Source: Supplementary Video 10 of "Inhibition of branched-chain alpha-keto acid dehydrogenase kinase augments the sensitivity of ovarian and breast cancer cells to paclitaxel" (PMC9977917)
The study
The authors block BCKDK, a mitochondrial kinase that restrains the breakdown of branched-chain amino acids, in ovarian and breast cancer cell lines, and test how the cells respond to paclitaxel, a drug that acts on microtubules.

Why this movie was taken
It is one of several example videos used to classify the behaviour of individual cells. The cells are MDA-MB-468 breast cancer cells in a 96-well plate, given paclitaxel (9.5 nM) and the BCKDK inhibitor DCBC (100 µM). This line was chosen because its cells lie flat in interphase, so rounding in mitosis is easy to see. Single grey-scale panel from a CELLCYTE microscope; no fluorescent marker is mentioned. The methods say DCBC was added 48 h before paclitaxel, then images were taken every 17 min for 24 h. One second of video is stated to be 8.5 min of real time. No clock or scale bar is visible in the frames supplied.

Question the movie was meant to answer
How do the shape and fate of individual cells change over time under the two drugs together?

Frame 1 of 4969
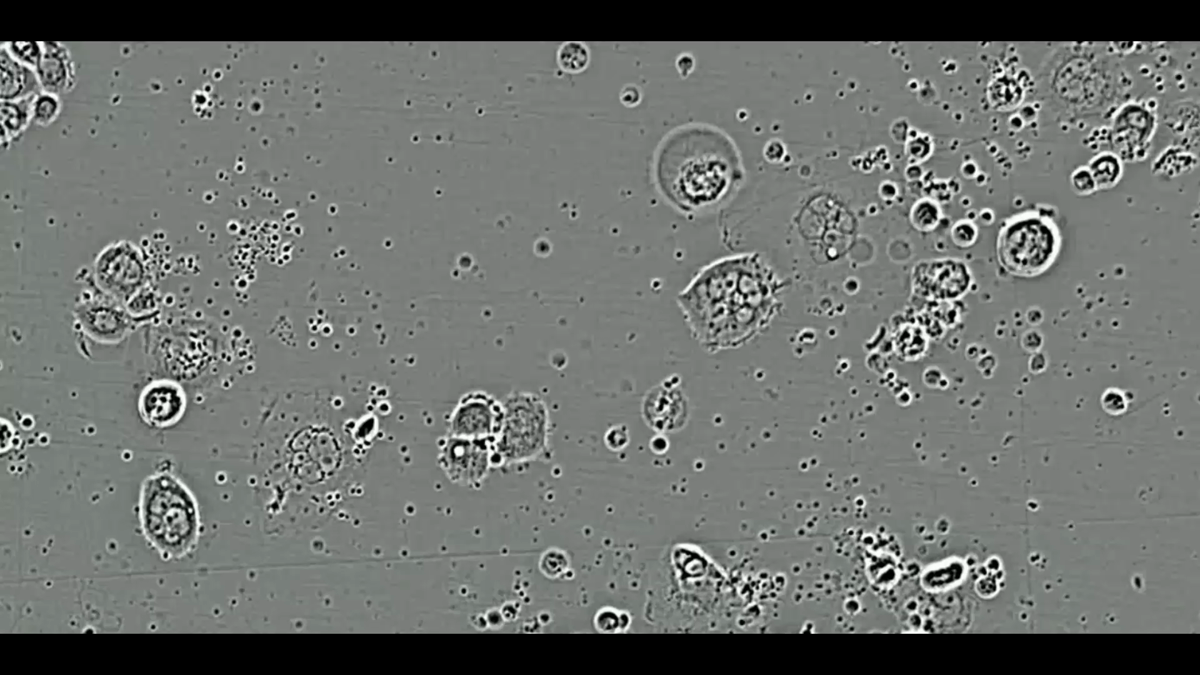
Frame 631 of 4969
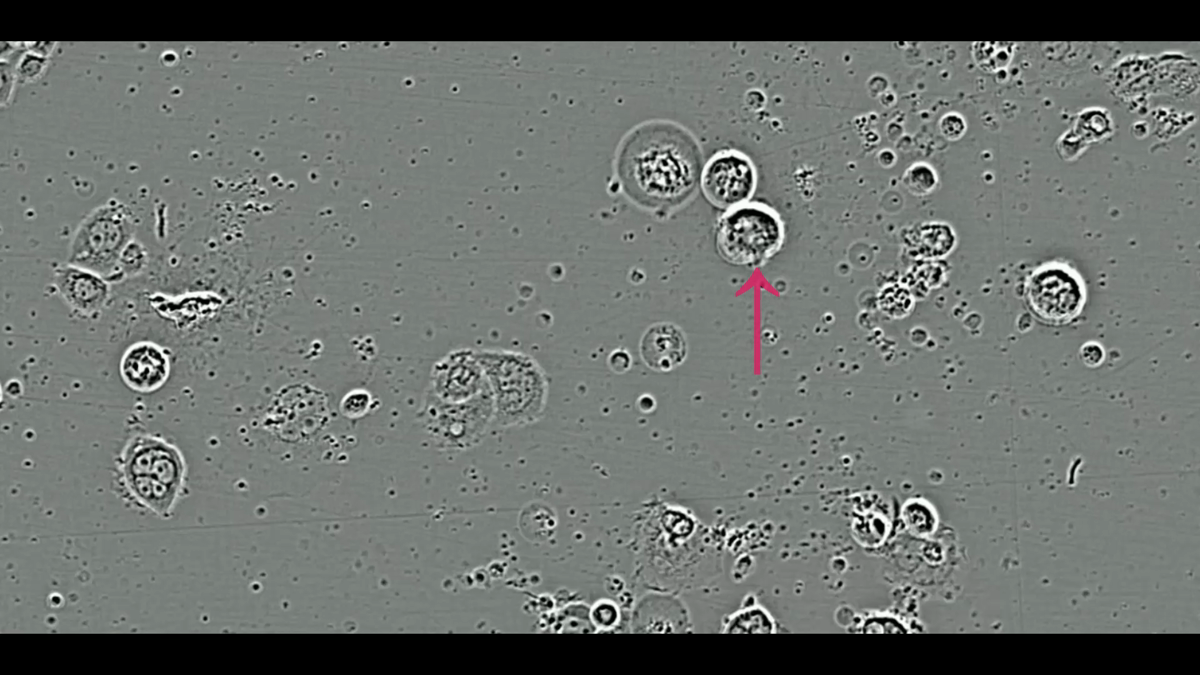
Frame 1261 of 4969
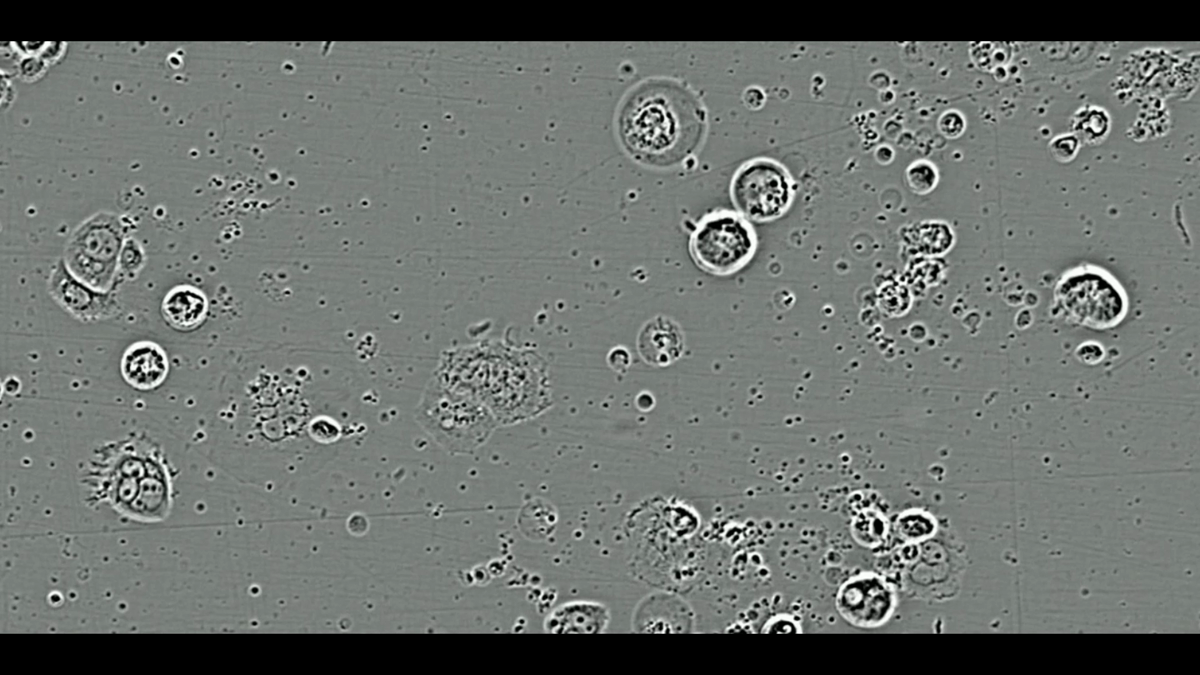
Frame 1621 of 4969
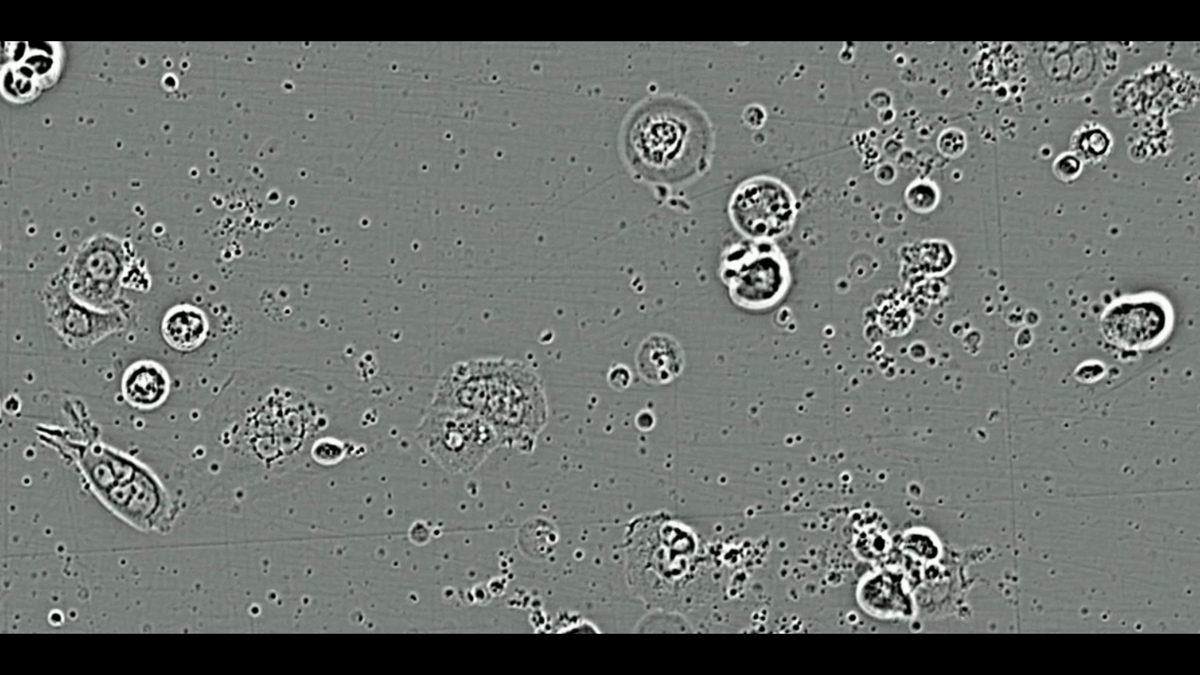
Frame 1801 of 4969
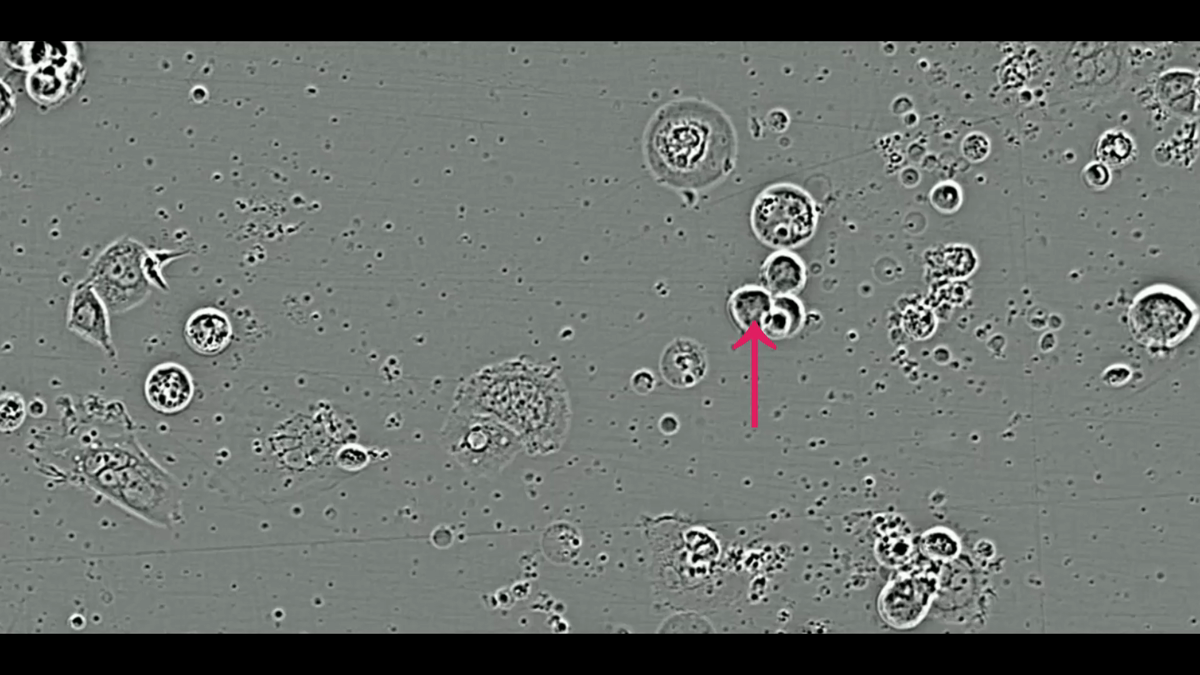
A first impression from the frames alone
Foam-like or multilobed nuclei are already widespread when the movie opens. Seen: in early frames several separate flat cells contain multiple rounded or polygonal compartments, some with dark central spots. Background: DCBC preceded paclitaxel by 48 h. Inference: if imaging began soon after paclitaxel, much of this abnormality arose under DCBC alone or is normal for the line, so BCKDK inhibition itself might impair division or cause vacuolation. The exact gap between paclitaxel addition and the first frame is not given.

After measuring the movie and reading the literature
Some cells are many-nucleated when filming starts
In one field, four of about ten flat cells appear to hold clusters of small nuclei when the film opens, but none of five other films opens with such a group, and the cause (earlier paclitaxel, an odd patch of cells, or the metabolic inhibitor) cannot be tested with the films supplied.

First, what could not be tested: there is no DCBC-only or untreated movie of MDA-MB-468, and no DNA marker. The cause of the nuclear form therefore stays open. The test of earlier paclitaxel exposure in the matching combination arm came out against it.

What is seen is clear. In the first image, 4 of about 10 scorable flat cells contain several rimmed compartments, many with a dark spot; a fifth is probable. In the one cell I followed, the arrowed cell, the pattern persists until it rounds. The compartments are then no longer visible. The cell splits into about three, spreads again, and its parts merge into one large flat cell with many spotted compartments. That cycle suggests nuclei rather than vacuoles in this cell. The neighbour has droplets as well, so it is less certain.

For this one example cell, the final multinucleate state cannot be credited wholly to the filmed mitosis, because it already looked multilobed before it.

The reader's interpretation, that DCBC alone did this, is not supported. None of five other movies opens with such a cluster, including four with DCBC plus paclitaxel, though isolated vacuolated or ambiguous cells occur. Clip start times are not stated. In the paper DCBC alone shows no visible multinucleate bar, but in MCF-7; most DCBC-only MDA-MB-468 cells divide. In its favour, 37 of 100 DCBC-only cells are round at time zero against 23 in DMSO (p = 0.044, uncorrected).

Earlier paclitaxel is my leading explanation, at about 45%. The file has 83 acquisitions, about 23.5 h, so it probably begins near the start of recording. Methods puts paclitaxel just before imaging; Results says cells had 'the drugs' for 48 h before filming. In the paclitaxel-only map 55 of 100 cells are round at time zero against 23 in DMSO. Against it, the combination map has only 31 (p = 0.26), and both MOESM8 and MOESM9 open mainly normal. MOESM9 has at least three bi- or trinucleate cells by its end, about 17 h later. A pre-existing or selected odd field is close behind (33%); DCBC alone is about 12%, and vacuoles or dying cells about 10%.

Multilobed nuclei after low-nanomolar paclitaxel are already published in a study that includes MDA-MB-468 (PMC11794704), and their origin and persistence are reviewed in PMC5717346. The finding is real in this field but ordinary; its use is as a caution about start time and this example cell.

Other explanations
Pre-existing giant or multinucleate cells, or an unusual field chosen for filming: about 33%. FOR: 0 of 5 other movies open this way; the field is sparse with much debris. AGAINST: several separate cells share the form; no untreated movie to check. DCBC alone: about 12%. FOR: Methods gives DCBC 48 h first; DCBC map 37/100 round at time zero versus 23/100 DMSO, p = 0.044, uncorrected. AGAINST: 0 of 4 other DCBC-plus-paclitaxel movies open with such a cluster; Fig. 6a shows no visible bar for DCBC alone, but in MCF-7; Fig. S7 shows most DCBC-only MDA-MB-468 divide, about 86%. Vacuoles or early death: about 10%. FOR: bright droplets and beaded texture in the neighbour. AGAINST: spots inside compartments, and loss then return around mitosis in the one cell followed. Edge enhancement alone: negligible, since single nuclei are shown elsewhere with the same style of processing.

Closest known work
Nearest opened: PMC11794704 (passages): HCC1143, HCC1806 and MDA-MB-468 given paclitaxel for 72 h; 1-81 nM gives increasingly frequent multilobular and multinucleated phenotypes. Same: cell line, drug, dose range and nuclear form. Differs: no BCKDK inhibitor; pictured cells are HCC1143. PMC5717346 (passages): review; cells leaving mitosis in paclitaxel are micronucleated, can persist for days, and show ectopic furrows, also below arresting doses. Same: form and proposed mechanism. Differs: no BCKDK inhibitor. PMC9977917 is the source (opened). Listing only: PMC10602348, multipolar missegregation with microtubule poisons; PMC10910128, BT2 as an uncoupler. Left as new: only the note that this example cell was already multilobed before the filmed mitosis; the DCBC-alone reading is untested.

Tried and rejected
Automated segmentation of occupancy, specks and ring cells: found 0-4 ring cells where many are visible, so it failed its positive control and is not used. Dark specks at the opening were 971/Mpx in main, 518 in MOESM8 and 766 in MOESM9, but magnification is uncalibrated. The power-spectrum zoom test crashed and gave no result. Repeated-frame check: each acquisition is held about 60 frames, so only distinct acquisitions were treated as repeats. MOESM11 and MCF-7 movies were not opened (limit of five). All nuclear and fate-map counts are unblinded eye counts.

